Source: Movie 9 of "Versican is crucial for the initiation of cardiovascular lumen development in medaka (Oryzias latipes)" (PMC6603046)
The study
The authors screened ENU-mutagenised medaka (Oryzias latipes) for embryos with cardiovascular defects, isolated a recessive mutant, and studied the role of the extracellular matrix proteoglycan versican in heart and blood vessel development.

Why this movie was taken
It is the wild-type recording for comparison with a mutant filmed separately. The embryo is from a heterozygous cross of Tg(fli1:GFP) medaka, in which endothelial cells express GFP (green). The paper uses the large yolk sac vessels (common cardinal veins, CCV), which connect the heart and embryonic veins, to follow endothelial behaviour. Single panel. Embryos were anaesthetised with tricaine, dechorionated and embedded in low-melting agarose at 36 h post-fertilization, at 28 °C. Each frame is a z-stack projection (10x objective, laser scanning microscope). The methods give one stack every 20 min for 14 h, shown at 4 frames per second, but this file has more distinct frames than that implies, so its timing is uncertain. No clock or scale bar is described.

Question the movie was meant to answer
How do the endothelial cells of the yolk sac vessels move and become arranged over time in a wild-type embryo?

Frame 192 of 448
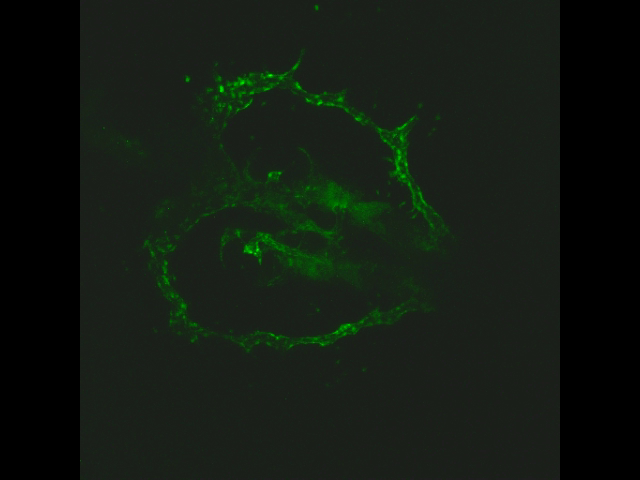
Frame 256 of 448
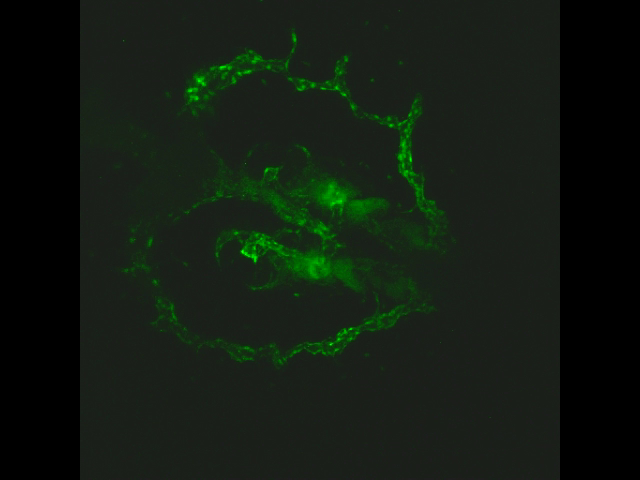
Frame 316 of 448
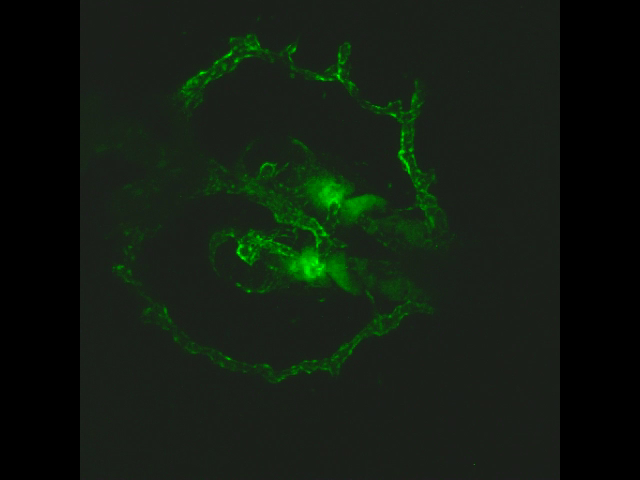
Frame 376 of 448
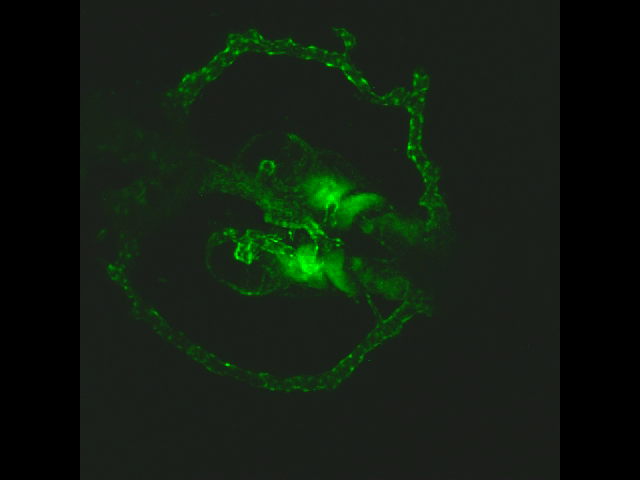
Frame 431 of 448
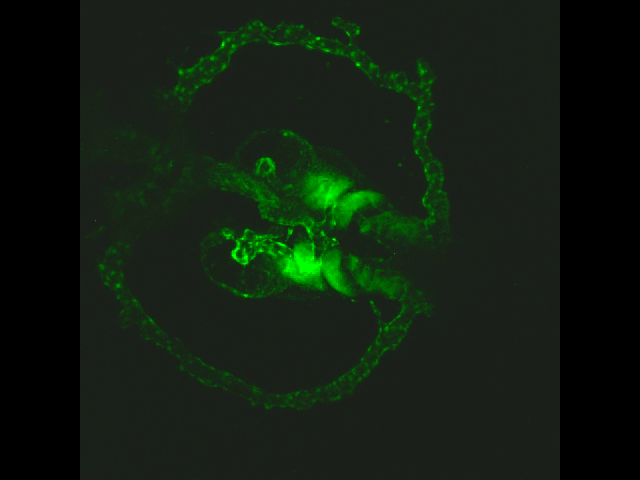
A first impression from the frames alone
Outer branches may act as temporary cell reservoirs: strands between them thin as branches grow and refill as branches shrink. Seen: from about frames 192-263 three outer projections lengthen and two become multicellular, while the wall between them thins to narrow concave strands with cells bunched at the branch bases. From about frames 325-376 the branches shorten and the same strands widen into an even, two-edged tube. The opposite timing suggests that cells leave the wall for the branches and later return. Inference: this would make the projections a way of storing and redistributing cells while the vein spreads, rather than failed sprouts. Tension, flattening of cells already in the strand, or rising luminal pressure could also widen it.

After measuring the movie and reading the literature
Vein branch gains cells as neighbouring wall thins
In one wild-type medaka embryo, for one of three side branches of a yolk vein, the adjoining wall thinned as the branch filled and recovered as it emptied, so cells may have moved out and back; no cell was followed, the other two branches did not clearly fit, and later widening looks largely like ordinary opening of the vessel.

First, what is missing: no cell was followed, so whether branch cells return to the wall is untested. The pattern fits 1 of 3 branches in 1 wild-type embryo.

The movie shows two common cardinal veins spreading over the yolk in 30 distinct images, each held about 15 frames. Three outward branches grow from the upper vein and the wall between them thins. The strand between the left and middle branches narrows from 12.9 to 6.0 px and loses about 40% of its fluorescence, thinnest around frame 308. The strand between the middle and trunk-side branches also thins, but loses no fluorescence. A second width method shows milder thinning and clear later widening.

The stated shortening of branches is mostly wrong. Only the left branch shortens and is absorbed while the strands widen. The middle one keeps its length but slims and loses nearly half its fluorescence. The trunk-side one gains until frame 383 and shortens later.

For the middle branch an exchange is plausible. With pixels near its base removed, so that a shared border cannot create the result, it gained 9.4 units as the adjoining strand lost 8.9, then lost 9.1 as that strand gained 7.8. The strand refilled first beside the branch while its far end stayed thin. Against this, the other strand gained 14.0 units at once, more than the branch could supply; the branch regained content at stacks 22-27 while the wall kept filling; the trunk-side pair shows no reciprocity; and a branch-poor part of the opposite vein correlates with the branch about as well in the whole-region test. That vein also widens, from 16-18 to 20-24 px, so lumen opening explains much of the final tube.

In the single lht movie, two measured strands thin from 13 to 8 px and neither refills. This agrees with failed return, but equally with absent lumen, and they thin so late that the movie may simply stop first.

The paper reports sprouts that extend and retract, failing to retract in the mutant; Fig. S10 marks these same branches, and Fig. 1I shows a smooth lumenised vein at 2.5 dpf. It gives no widths or contents in what I read. In zebrafish, tracked nuclei show sprout cells returning to a parent vein under flow.

Verdict: partly confirmed, a new case of known sprout regression. Photoconverting the middle branch near the frame-300 stage would decide it.

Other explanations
(a) Lumen opening and flattening of cells already in place, without return, about 30%. For: the other vein widens from 16-18 to 20-24 px over stacks 24-28, two-edged walls appear throughout, S23 widens beyond any branch loss, lht strands with no lumen do not widen. Against: the abrupt loss from distal B2 and one-sided S12 refill precede most of that widening. (b) Supply along the wall from the head-end clump or the trunk side, about 12%, and probably adding later. Against at stacks 20-22: the B1-side neck of S12 stays thin; supply to S23 from the trunk side is not excluded. (c) Focus, projection or rising GFP, about 8%. For: 10x projections, rising signal, hand-set landmarks. Against: constant background; 25 jitters of +-3 px give SDs of 1-2 units against about 10; the exchange survives removal of the border. Division and death cannot be separated from movement.

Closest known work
PMC13723401 (Development 2026; opened) is nearest: in zebrafish subintestinal veins, tracked nuclei show sprout tip cells migrating back into the parent vein with flow, and sprouts retained with more cells without flow. Same: outward sprouts of a vein over the yolk, cells returning. Differs: species, vessel, direct tracking; no thinning and refilling of wall between sprouts in passages read. PMC4401649 (PLoS Biol 2015; opened): cells leave pruned branches and join neighbours without cell death; cross-branches, not blind sprouts. PMC12702683 (abstract opening only): tip cells extend and retract protrusions. PMC6603046 (source; opened) reports extension and retraction. Left as new: only the matched, opposite change in content of one branch and its adjoining wall in medaka CCV. Other searches found nothing closer.

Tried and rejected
Threshold width of the lower vein dropped because the dim lumen did not fill at threshold 48; replaced by a smoothed outline. Blob counts too noisy as nuclei. Whole-region correlations not specific; repeated without the shared border they were stronger, but the opposite-vein control was not repeated against distal B2. Mutant strands, first judged by eye, were then measured: apparent breaks elsewhere in the ring could be loss of focus, so no claim of breaking is made. Quantitative cell tracking was not possible at this interval.

